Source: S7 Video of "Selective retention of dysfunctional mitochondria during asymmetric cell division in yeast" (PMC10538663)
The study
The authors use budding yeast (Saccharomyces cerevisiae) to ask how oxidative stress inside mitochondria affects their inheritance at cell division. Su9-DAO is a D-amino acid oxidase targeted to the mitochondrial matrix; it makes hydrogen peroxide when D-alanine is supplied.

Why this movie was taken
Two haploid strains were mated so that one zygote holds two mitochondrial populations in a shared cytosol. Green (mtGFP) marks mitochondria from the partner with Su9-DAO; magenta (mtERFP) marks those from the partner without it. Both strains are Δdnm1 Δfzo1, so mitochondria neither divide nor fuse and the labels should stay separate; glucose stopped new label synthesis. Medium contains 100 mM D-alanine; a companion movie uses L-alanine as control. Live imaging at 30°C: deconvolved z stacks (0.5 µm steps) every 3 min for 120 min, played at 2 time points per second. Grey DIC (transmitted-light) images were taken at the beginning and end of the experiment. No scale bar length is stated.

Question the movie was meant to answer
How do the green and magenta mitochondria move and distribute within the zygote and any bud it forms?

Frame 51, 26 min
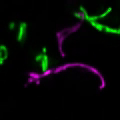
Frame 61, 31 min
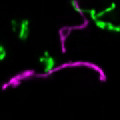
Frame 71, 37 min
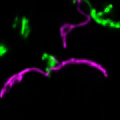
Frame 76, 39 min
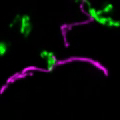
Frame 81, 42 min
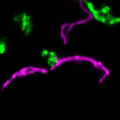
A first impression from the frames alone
The same mtGFP mass is passed over in two successive budding rounds while touching the mtERFP tubules that go in. Seen: mtERFP passes the mtGFP tip into the first presumed bud (26-37 min) and again into a second (89-110 min). The mtGFP mass touches the moving tubule both times, bends and forks, and shows no lasting entry. The second round acts as an internal replicate: the cytosol and parents are the same, but the bud site is new and the mtGFP is already close to the neck, so position alone explains the exclusion poorly. Inference: the defect probably lies in motor engagement or release from an anchor. A cytosol-wide transport failure is unlikely because neighbouring tubules move.

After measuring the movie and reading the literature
Stressed mitochondria stay behind through two bud rounds
In one mated yeast cell, the same clump of oxidatively stressed mitochondria stays near the bridge while healthy mitochondria enter two successive buds, an example of the retention the source paper already reports, although a neighbouring cell lets some stressed mitochondria through.

The second refusal rests on one zygote, and the tests that would settle its cause cannot be run here: there is no motor or anchor label, no z stack, no unstressed second bud and no D-alanine wash-out.

Within that limit the observation is real. On the corrected clock (3 min per five frames from frame 26), healthy magenta mitochondria enter a first bud at about 0-27 min and a second from 60 min. One green, peroxide-producing mass can be followed through all 41 time points. It enters 0 of 2 buds: green stays at bleed-through level in the first bud at all 30 points after separation and in the second at all 3, with none on the second-bud side before that. In the second round the magenta tip advances 38 pixels to y=97 while the lowest green edge stays within an 8-pixel band.

The controls mostly agree. Green enters in 2 of 2 L-alanine movies, S6 and S8, and S9, the other two-label D-alanine movie, repeats first-round exclusion. S9 cannot test a second round.

Three measurements go against the first reader's account. In the same field, a neighbouring zygote sends a thin green strand toward its upper bud, and at 45-60 min a separate green piece lies on the bud side. So 3 of 4 D-alanine buds exclude green, not all. "Touching" is apposition in a flat projection, present throughout, with gaps up to 15.6 pixels at a strict threshold. And the second bud is not an independent replicate: its neck lies beside the first, with the same clump, D-alanine and competing tubule. It argues that distance is not the obstacle, but leaves shape, crowding and anchoring open.

The best explanation is the paper's own: stressed mitochondria lose Mmr1-dependent Myo2 recruitment while cytosol and tracks serve their neighbours. What this movie itself shows is only that transport was working for the magenta tubules; motor loss versus anchoring is untested.

The paper cites this video for this behaviour, states that retained mitochondria often lie close to those moving in, and gave reviewers 49 example cells. Its Fig 8C shows a bias with a wide spread over 150 D-alanine zygotes. Two rounds for one mass was not found in what I read, nor in seven searches. It is a small addition that continuing stress would predict. A useful next step is to score first and second buds in many zygotes and remove D-alanine between rounds, asking whether a refused mass recovers.

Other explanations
1. Cortical anchoring (Num1 or Mfb1), alone or added. For: the mass stays near the bridge. Against: its shape keeps changing; the paper's Mmr1/Myo2 data explain retention without it. Not separable here. About 25% as contributor, 8% as sole cause.

2. Geometry or crowding: a lump is hard to thread through a neck holding mtERFP. For: the mass is clumped, while the mtGFP that passes in the neighbouring zygote is a thin strand; the second neck is beside the first in the final DIC. Against: the first-round mass starts with a pointed tip at the bridge; both labels enter together in S6. About 25% as contributor, 8% as sole cause; clumping may follow from stress.

3. Chance or label effect. For: one zygote, and the neighbour differs. Against: Fig 8C, switched mating types, S9. DAO was always with GFP in the figures seen, but GFP enters in L-alanine. About 7%.

4. Cytosol-wide transport failure: excluded in this zygote, since mtERFP enters both buds. Under 2%.

5. Imaging artefact (mtGFP in a bud but out of focus or bleached). For: no z stacks; a dim interval at 48-63 min. Against: bud green is at bleed-through level at all points and the mass regains its signal. About 3%.

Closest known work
PMC10538663 (opened; source and nearest): same strains, same exclusion, same closeness and same motor explanation. Left over: one mass passed over in two successive rounds, in one zygote.

PMC12810922 (opened in passages): selection against mutant mtDNA in progeny of heteroplasmic zygotes over generations; mtDNA and flow cytometry, and in the passages read no single mass followed past two buds.

PMC4742906 (opened in passages): Mfb1 and Num1 anchor mitochondria in mothers; basis for the anchoring rival, but that population is high-functioning and at the mother tip.

PMC6829665 (opened in passages): fission yeast zygotes keep labelled parental mitochondria apart by tethering; different organism, and meiosis.

PMC9010424 (abstract only): Mmr1 degradation releases mitochondria in the bud; bears on release, not retention.

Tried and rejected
Looked for mtGFP hidden in either bud: only bleed-through level. Looked for splices or loss of the mass: regular 5-frame holds and a recovering dip. Tried S9 as a second two-round case: its second bud holds neither label and is at the far pole. Tried S6 for second-bud inheritance without stress: no completed second round. Tested 'contact' as a special event: rejected, the mass is near mtERFP almost always. Tested absolute exclusion within the field: rejected, the neighbouring zygote passes some mtGFP toward its bud and a separate piece ends on the bud side. Seven literature searches found no closer report of one mass passed over twice. Centroid motion was not used as motility because the cells rotate.

